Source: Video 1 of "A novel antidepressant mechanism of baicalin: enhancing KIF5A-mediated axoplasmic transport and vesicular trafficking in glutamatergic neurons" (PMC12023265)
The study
The authors ask whether baicalin, a plant flavonoid tested as an antidepressant, affects axoplasmic transport in hippocampal neurons. They use chronically stressed mice and, in culture, HT22 mouse hippocampal neuronal cells treated for 24 h with the stress hormone corticosterone (CORT, 20 µM), with or without baicalin (4 µM).

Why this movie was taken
It belongs to the cell culture part, in which vesicles were followed live. HT22 cells were stained for 2 min with 4 µM FM1-43 (green here), a fluorescent dye that labels vesicle membranes, then washed and filmed on an inverted fluorescence microscope with a 455 nm excitation filter. Single panel, one colour. The file has no caption or label, so the condition is unsure: it could be control, CORT or CORT plus baicalin; control is only a guess from the file order. The figure legend says 30 s of recording was sped up to 5 s, while the methods say imaging lasted 1 min. No scale bar or clock is visible in the first and last frames.

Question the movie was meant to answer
Do the labelled vesicles move in this condition, and if so where, in which direction and how fast?

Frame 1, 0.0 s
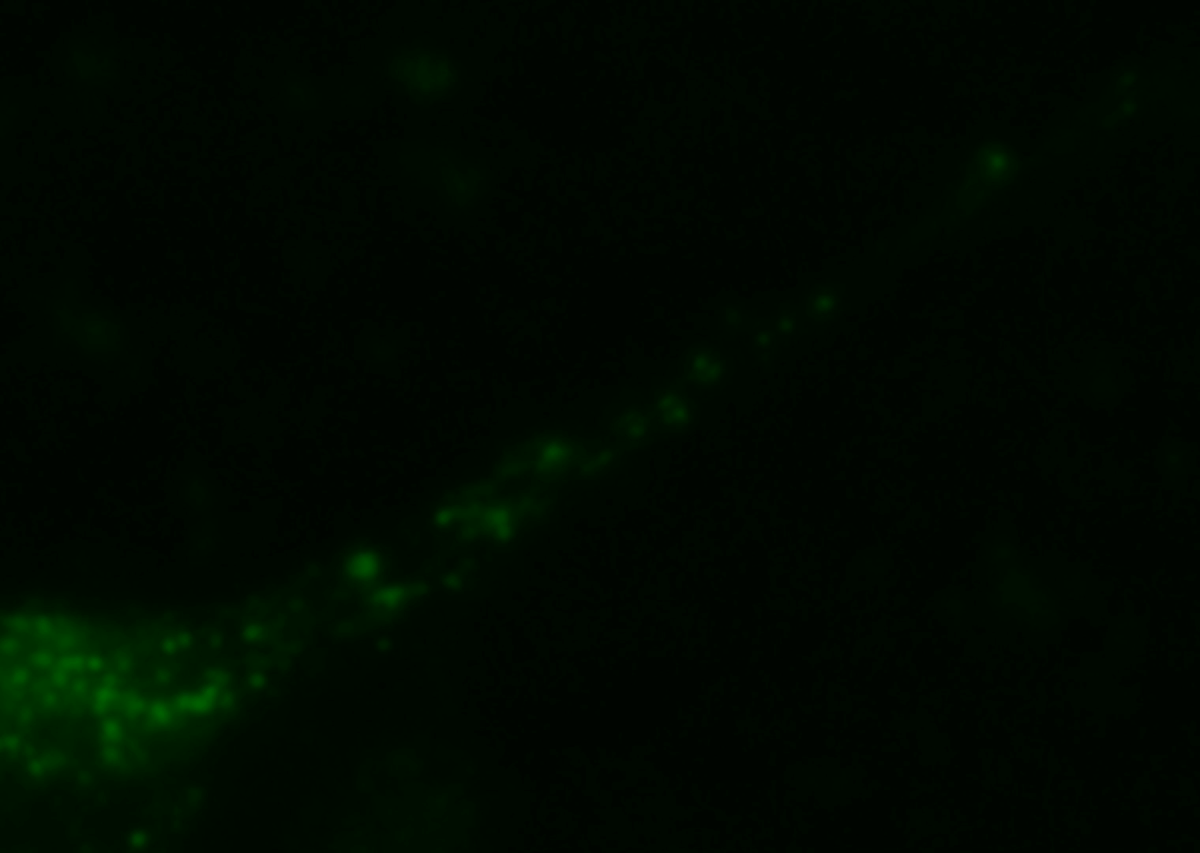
An HT22 hippocampal cell has taken up FM1-43 by endocytosis, and its internalised membrane now fills the visible part of the cell body and is strung along one long, tapering process that runs on out of the field, so its tip is not seen. FM1-43 fluoresces strongly only when inserted in membrane and crosses it poorly, so after the wash the puncta are probably endosomes and recycling vesicles, with some late endosomes or lysosomes; the dye does not tell them apart.

In neurons generally, kinesins carry cargo along microtubules toward plus ends and dynein toward minus ends. In an axon, those directions mean outward to the tip and back to the soma, but early neurites of cultured hippocampal neurons often hold microtubules of both orientations (PMC12718633). HT22 cells are an immortalised line, so this process is axon-like at best and its polarity is unknown. Recycling synaptic vesicles in hippocampal axons can also move on actin rather than microtubules (PMC7578807). The experiment asks whether this traffic runs, and whether corticosterone or baicalin alters it; the condition here is not labelled.

At this moment, vesicles crowd the soma, cluster in the widened base of the process, and thin to single file farther out. One bright, isolated carrier sits in the far stretch, with a faint pair beyond it. Larger blobs near the base could be big endosomes or several unresolved vesicles. That gradient fits a soma-centred endosomal pool, but also simply a thicker cell body. One frame cannot separate moving cargo from paused or stalled cargo.

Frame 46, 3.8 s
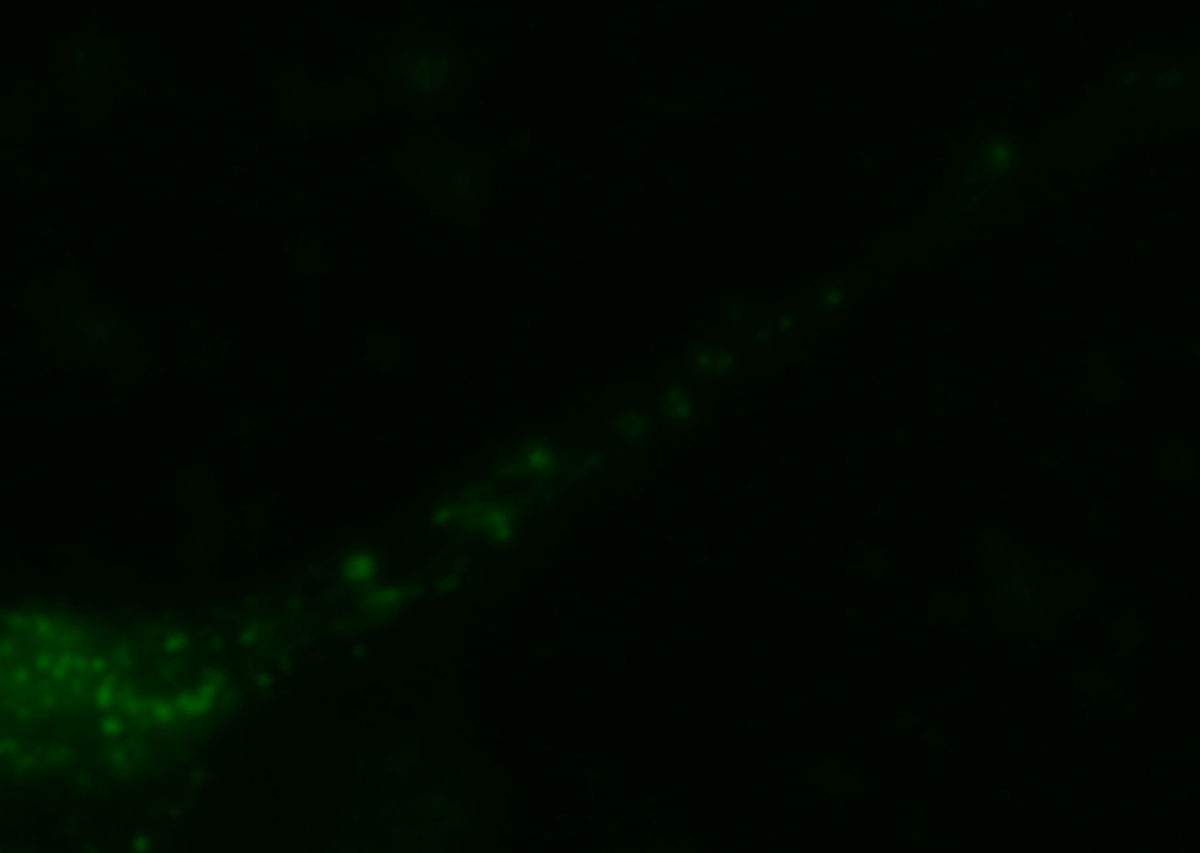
The process carries two-way vesicle traffic, with most of the labelled cargo paused or barely moving. The clearest run is at the far end: the inner of the faint pair slides outward, overtakes its stationary partner, and travels about two widths of the large basal blob, mostly after 1.7 s. In the middle stretch, a small vesicle creeps away from the soma and a doublet resolves into two as one member moves outward. Nearer the base, the bright punctum at the distal edge of the cluster slips back toward the soma, as does a faint one closer to the cell body.

One vesicle passing another that stays put, with others moving the opposite way, rules out stage drift or stretching of the process as the sole cause. Directed runs would fit kinesin and dynein working on individual vesicles, or actin-based propulsion, with tethering or crowding holding the rest; constrained diffusion could explain the smallest shifts. The bright distal carrier edges only slightly outward, so it is largely paused. The somatic pool mostly just jostles. Because the true playback rate is uncertain and there is no scale, absolute velocities cannot be read.

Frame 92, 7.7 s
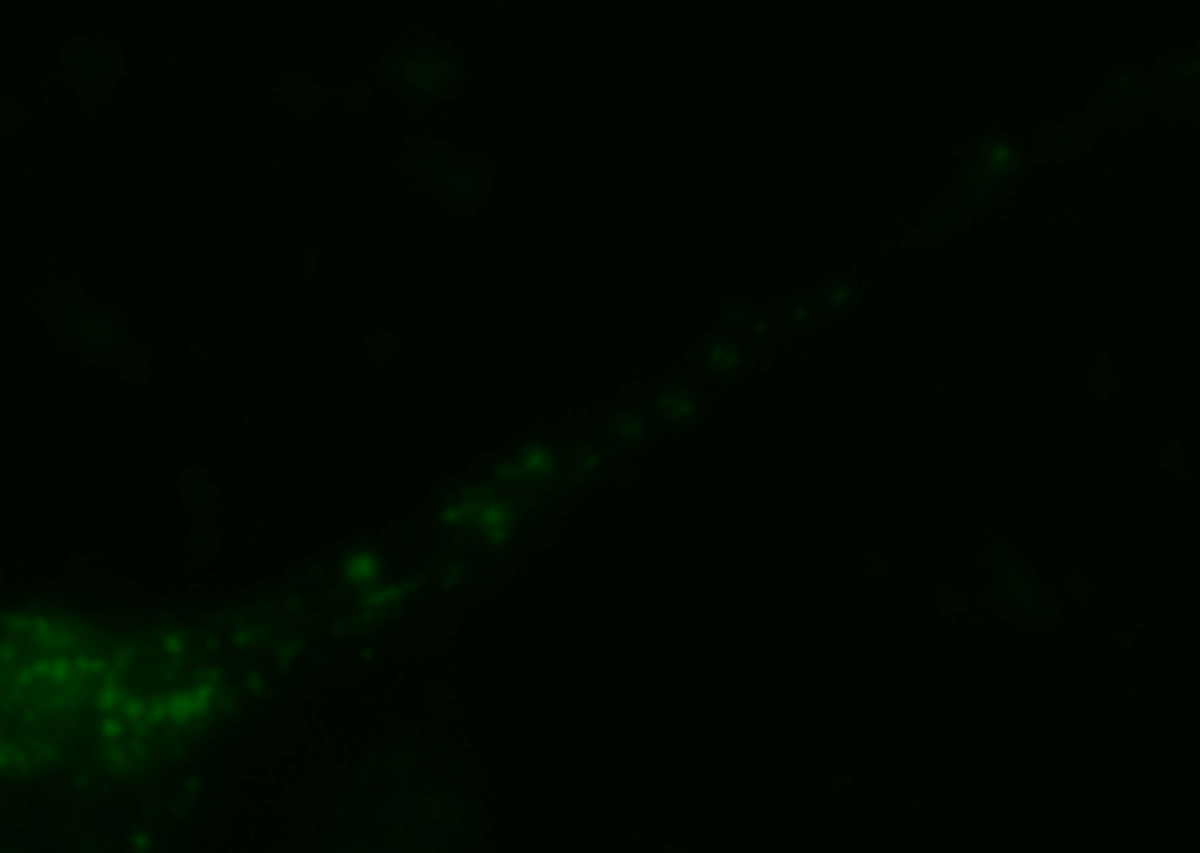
The process keeps up slow, mostly short-range traffic, while much of its cargo stays parked. At the far end, the vesicle that had overtaken its partner slows but keeps moving outward and reaches the edge of the field, while the partner stays behind. In the middle stretch, the doublet draws together again as its inner member moves outward toward its partner. This could be two carriers catching up, docking or fusing, or simply overlapping below the resolution limit. Just beyond it, one faint vesicle holds still, while the next sits through the first half of the interval and then steps outward by more than half the width of the large basal blob; the carrier after that creeps the same way. Nearer the soma, a small punctum slips a little back toward the cell body.

The bright distal carrier and the large blob at the base hold almost still, which fits anchoring, balanced motors or lack of motor engagement. The outward steps are therefore not a shift of the whole process, but for the shortest ones motor-driven steps and constrained diffusion remain hard to separate. The somatic pool keeps its arrangement.

Many puncta dim gradually, probably through bleaching or focus change; exocytosis would more likely make individual vesicles lose dye abruptly, so this is not evidence of release.

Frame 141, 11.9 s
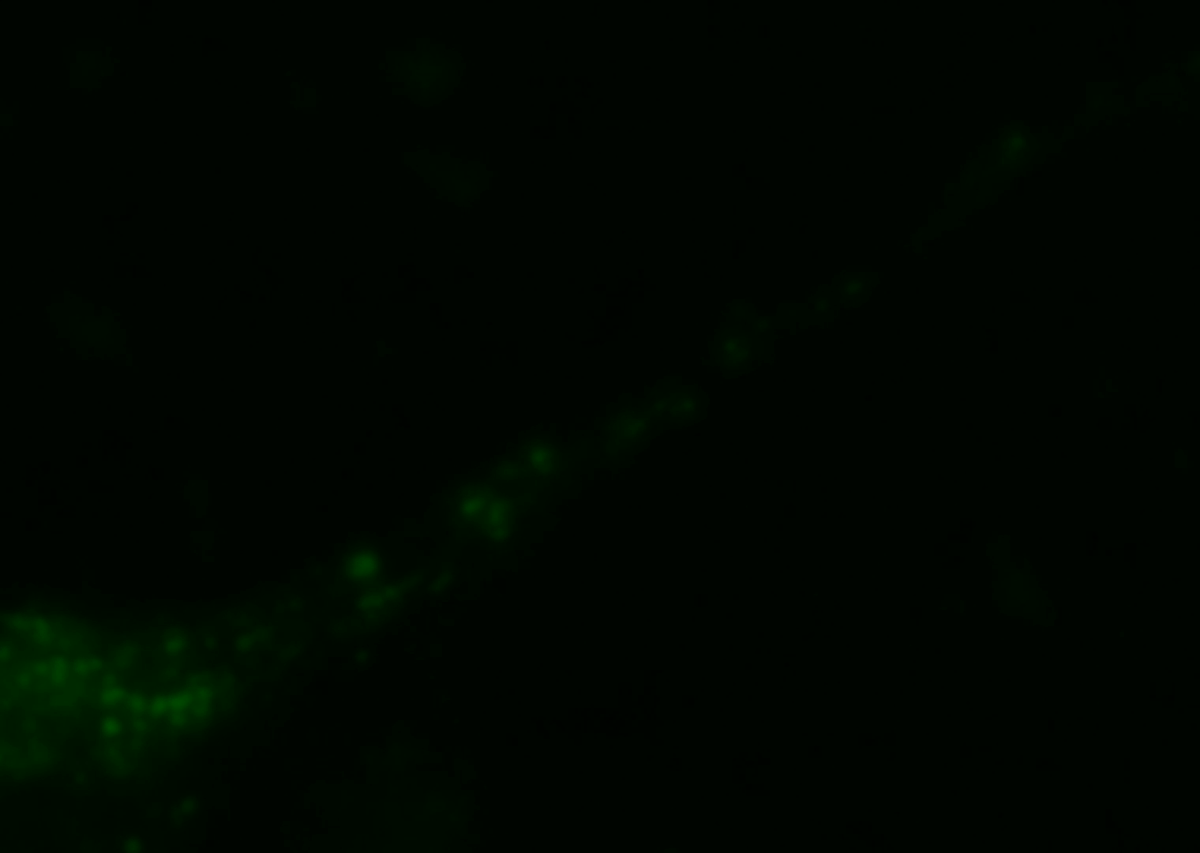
Outward movement now prevails in the far half of the process, and the bright distal carrier, previously almost parked, moves outward, mainly late in the interval. The faint vesicle between the middle and distal carriers advances earlier, by nearly the width of the large basal blob, and then stops; the next carrier out creeps the same way. The doublet nearer the soma moves slightly outward and rounds into one spot. A faint vesicle just ahead of that doublet stays where it is, so the gap between them shrinks. Different timing, and a parked vesicle among moving ones, suggest separately engaged carriers rather than stretching or bulk flow, probably kinesin-driven if plus ends point outward. Near the distal carrier, the faint widening of the process behind it largely stays put while the carrier advances through it.

Nearer the soma, the cluster tightens as its inner member moves outward, about one blob width, to join its stationary partners, while a faint punctum below slips back toward the soma. The large basal blob holds still, so traffic remains local and two-way. The somatic pool keeps its arrangement; its softening is probably focus drift and bleaching, not dye release.

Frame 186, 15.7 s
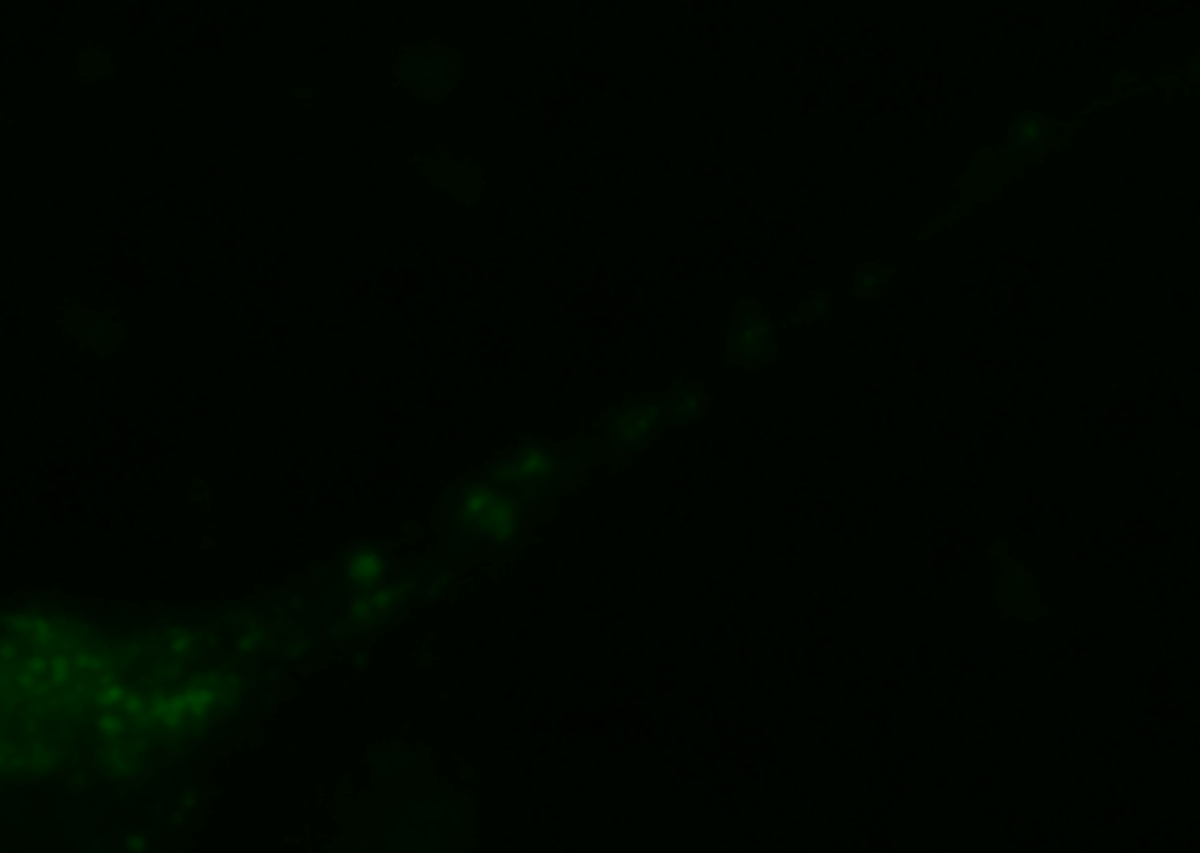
Outward movement continues in the far half of the process: the middle carrier, the next bright carrier out and the bright distal carrier all creep outward, each by roughly half to one width of the large basal blob and at a fairly even pace. Two faint vesicles between them stay parked. The middle carrier closes on the first until the two nearly touch, and the second stays still between its moving neighbours. Moving and parked cargo interleaved in one stretch argue against stretching or bulk flow as the main cause and fit motors engaged on some vesicles only. The faint widening behind the distal carrier also stays in place as the carrier pulls away from it, so the membrane around it is not moving along. A soft glow around the middle carrier does travel with it, but may be only its own blurred light.

The punctum at the distal edge of the basal cluster reverses, slipping toward the soma late on while vesicles beyond it move outward, perhaps drawn by dynein, although the distance is short. The large basal blob and neighbouring cluster barely move. Beside the blob, an elongated structure now looks more like separate spots: possibly vesicles separating or a tubular endosome dividing, but focus could also explain it. The somatic pool keeps its arrangement.

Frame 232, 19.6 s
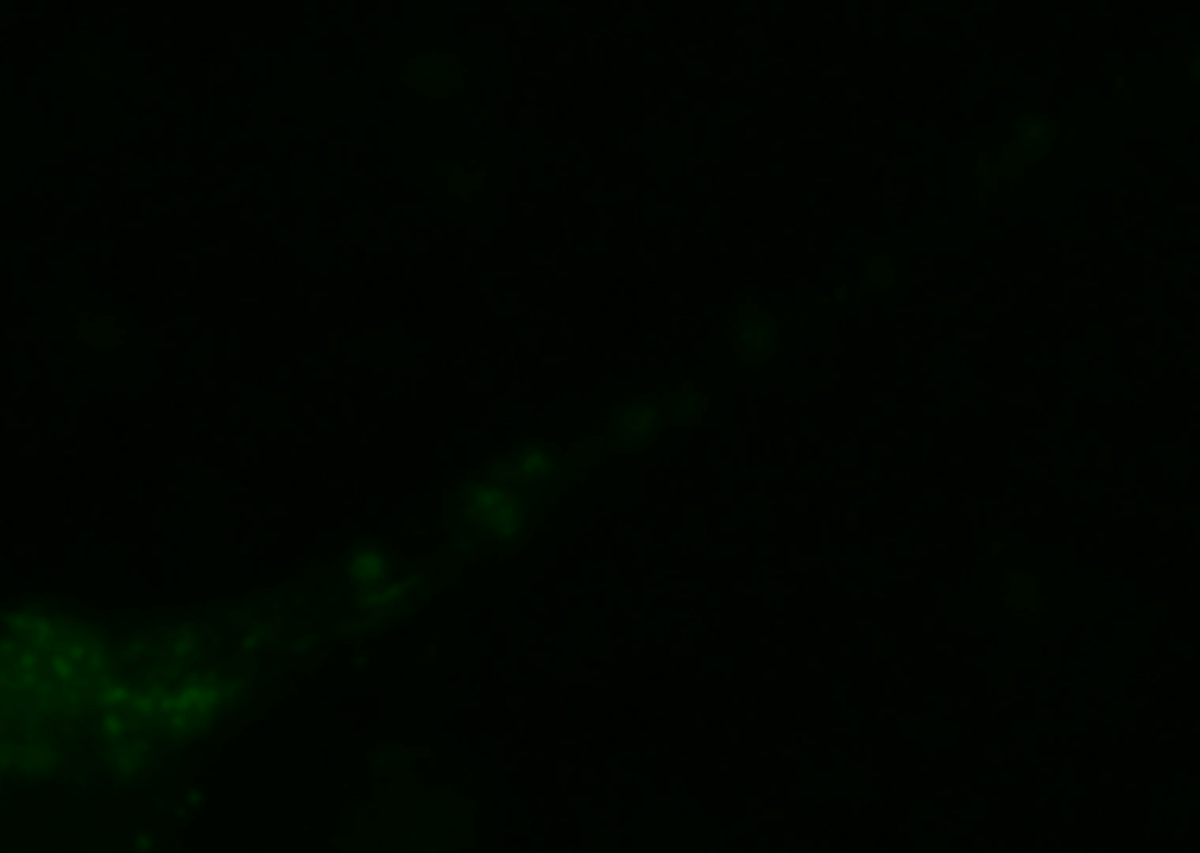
Visible transport has quietened in part. The bright distal carrier and the middle carrier hardly advance, and the large basal blob stays parked, so most cargo is again paused, tethered or not engaged by motors. The faint vesicle between these two carriers, parked until now, steps outward again by nearly the width of the blob, although it is very dim.

Beside the basal blob, two separate spots draw into a thin streak along the process late in the interval, apparently as the inner one moves outward. This could be a tubular endosome stretched along a microtubule, or vesicles lining up on a shared track. It weakens my earlier suggestion of a dividing endosome, since the separation did not last.

In the cluster beyond the blob, the outermost punctum draws out toward the soma into a short bar by about 18 s and then rounds up again near its starting place, as a brief tubular extension or two vesicles sliding apart and together would do. Late in the interval, a small vesicle appears on the soma side of that cluster and begins to move toward the soma.

The distal carriers fade and broaden into soft discs together, which points to focus loss plus bleaching, not exocytosis. The somatic pool keeps its arrangement.

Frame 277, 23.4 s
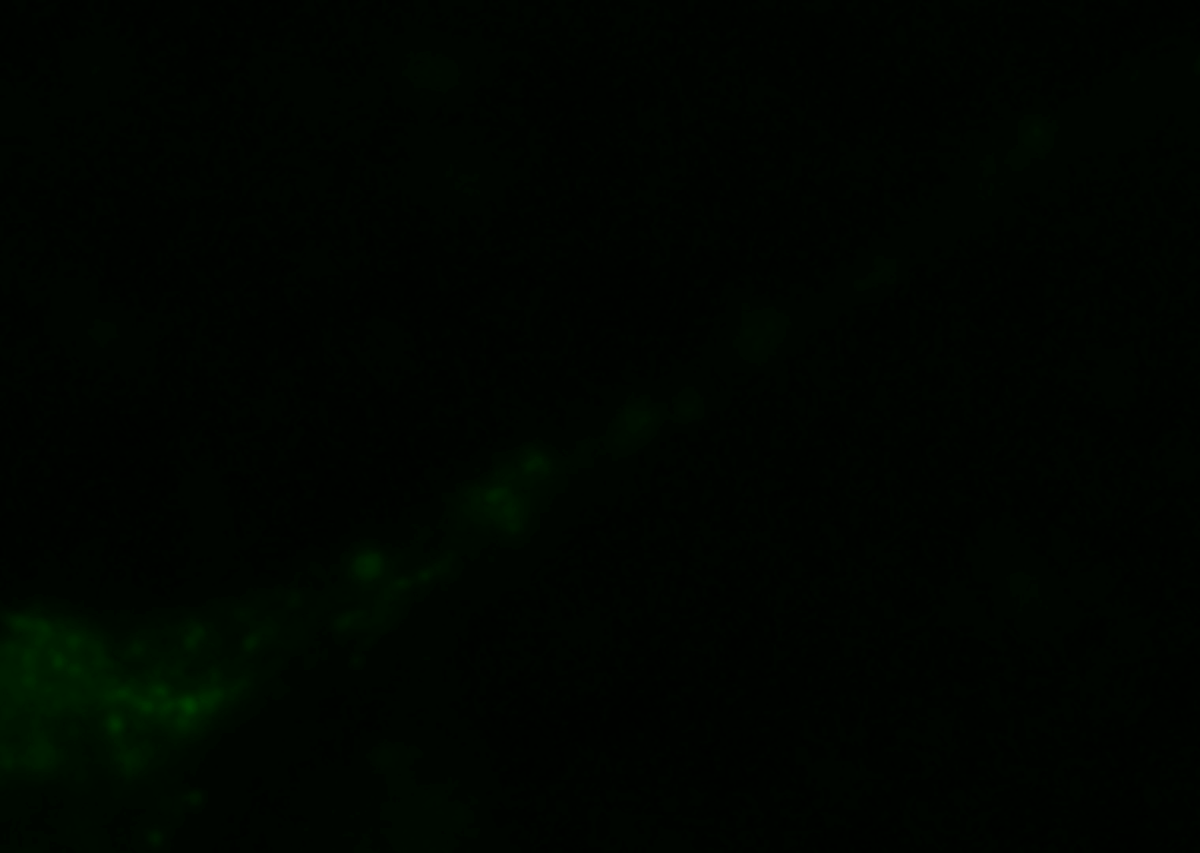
The process now shows directed transport in both directions within one short stretch beside the basal blob. The thin streak slides outward in steady small steps, a little over one blob width, and comes clear of the blob, which stays parked. A small vesicle that left the neighbouring cluster moves the opposite way, toward the soma, by more than one blob width until about 21 s, when it meets the streak's leading end and can no longer be told from it, so part of the streak's apparent lengthening is this newcomer. Behind the streak, another carrier leaves the inner part of the process, jumps outward at about 21 s, and ends about two blob widths farther along.

Cargo moving oppositely past a stationary neighbour is hard to explain by drift or stretching. It suggests motor-driven movement on tracks, probably kinesin outward and dynein inward if plus ends point outward here, though mixed microtubule polarity would serve as well. The streak shows two brighter spots along its length by the end, so it may be a beaded tubular endosome or a short train of vesicles.

The nearby cluster shifts only slightly, and the distal carriers stay close to their earlier positions, now too dim for small steps to be trusted. The somatic pool rearranges only locally. Dimming continues broadly, consistent with bleaching and defocus.

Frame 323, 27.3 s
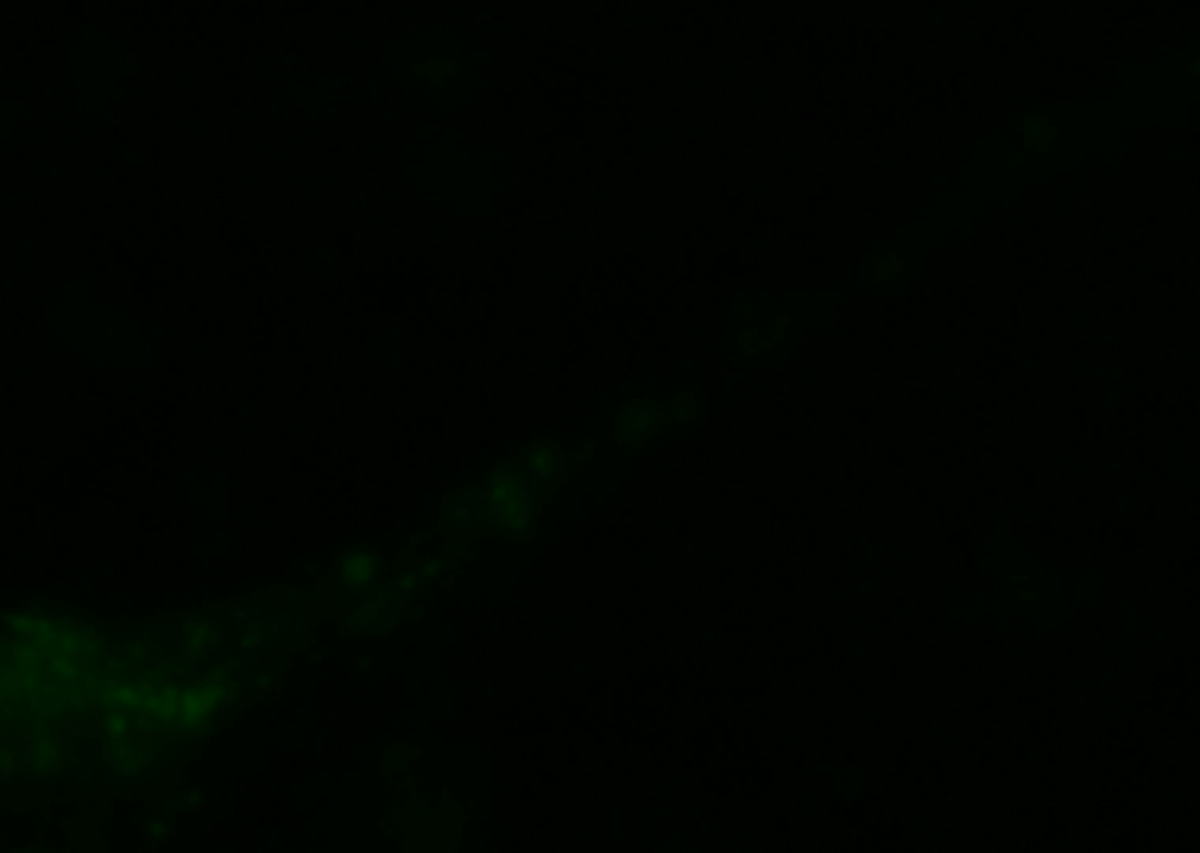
The two-way traffic continues, and the large basal blob, which I had treated as anchored, now creeps toward the soma. It begins after a pause lasting about half the interval and covers nearly half its own width, while the outermost punctum of the cluster just beyond it edges outward. Opposite movements by neighbours argue against simple drift or uniform stretching of the process. A weakly engaged dynein could be pulling the blob, or a tether may have slackened; a change in local membrane shape is also possible.

The streak beside it nearly stops and resolves into a pair of clear spots, while the carrier behind it moves outward until about 25 s, narrowing the gap, and then stalls and blurs. This favours a train of vesicles on a shared track over a single tubular endosome, although a beaded tubule or a focus change could look similar.

At the neck, a vesicle emerges from the edge of the somatic pool at about 25 s and moves slowly outward into the base of the process. This is a visible case of cargo leaving the cell body, though it could also have come up into focus at the pool's edge before moving.

The carriers farther out are nearly stationary, apart from a possible small outward step by one faint vesicle. The rest of the somatic pool keeps its arrangement as dimming continues.

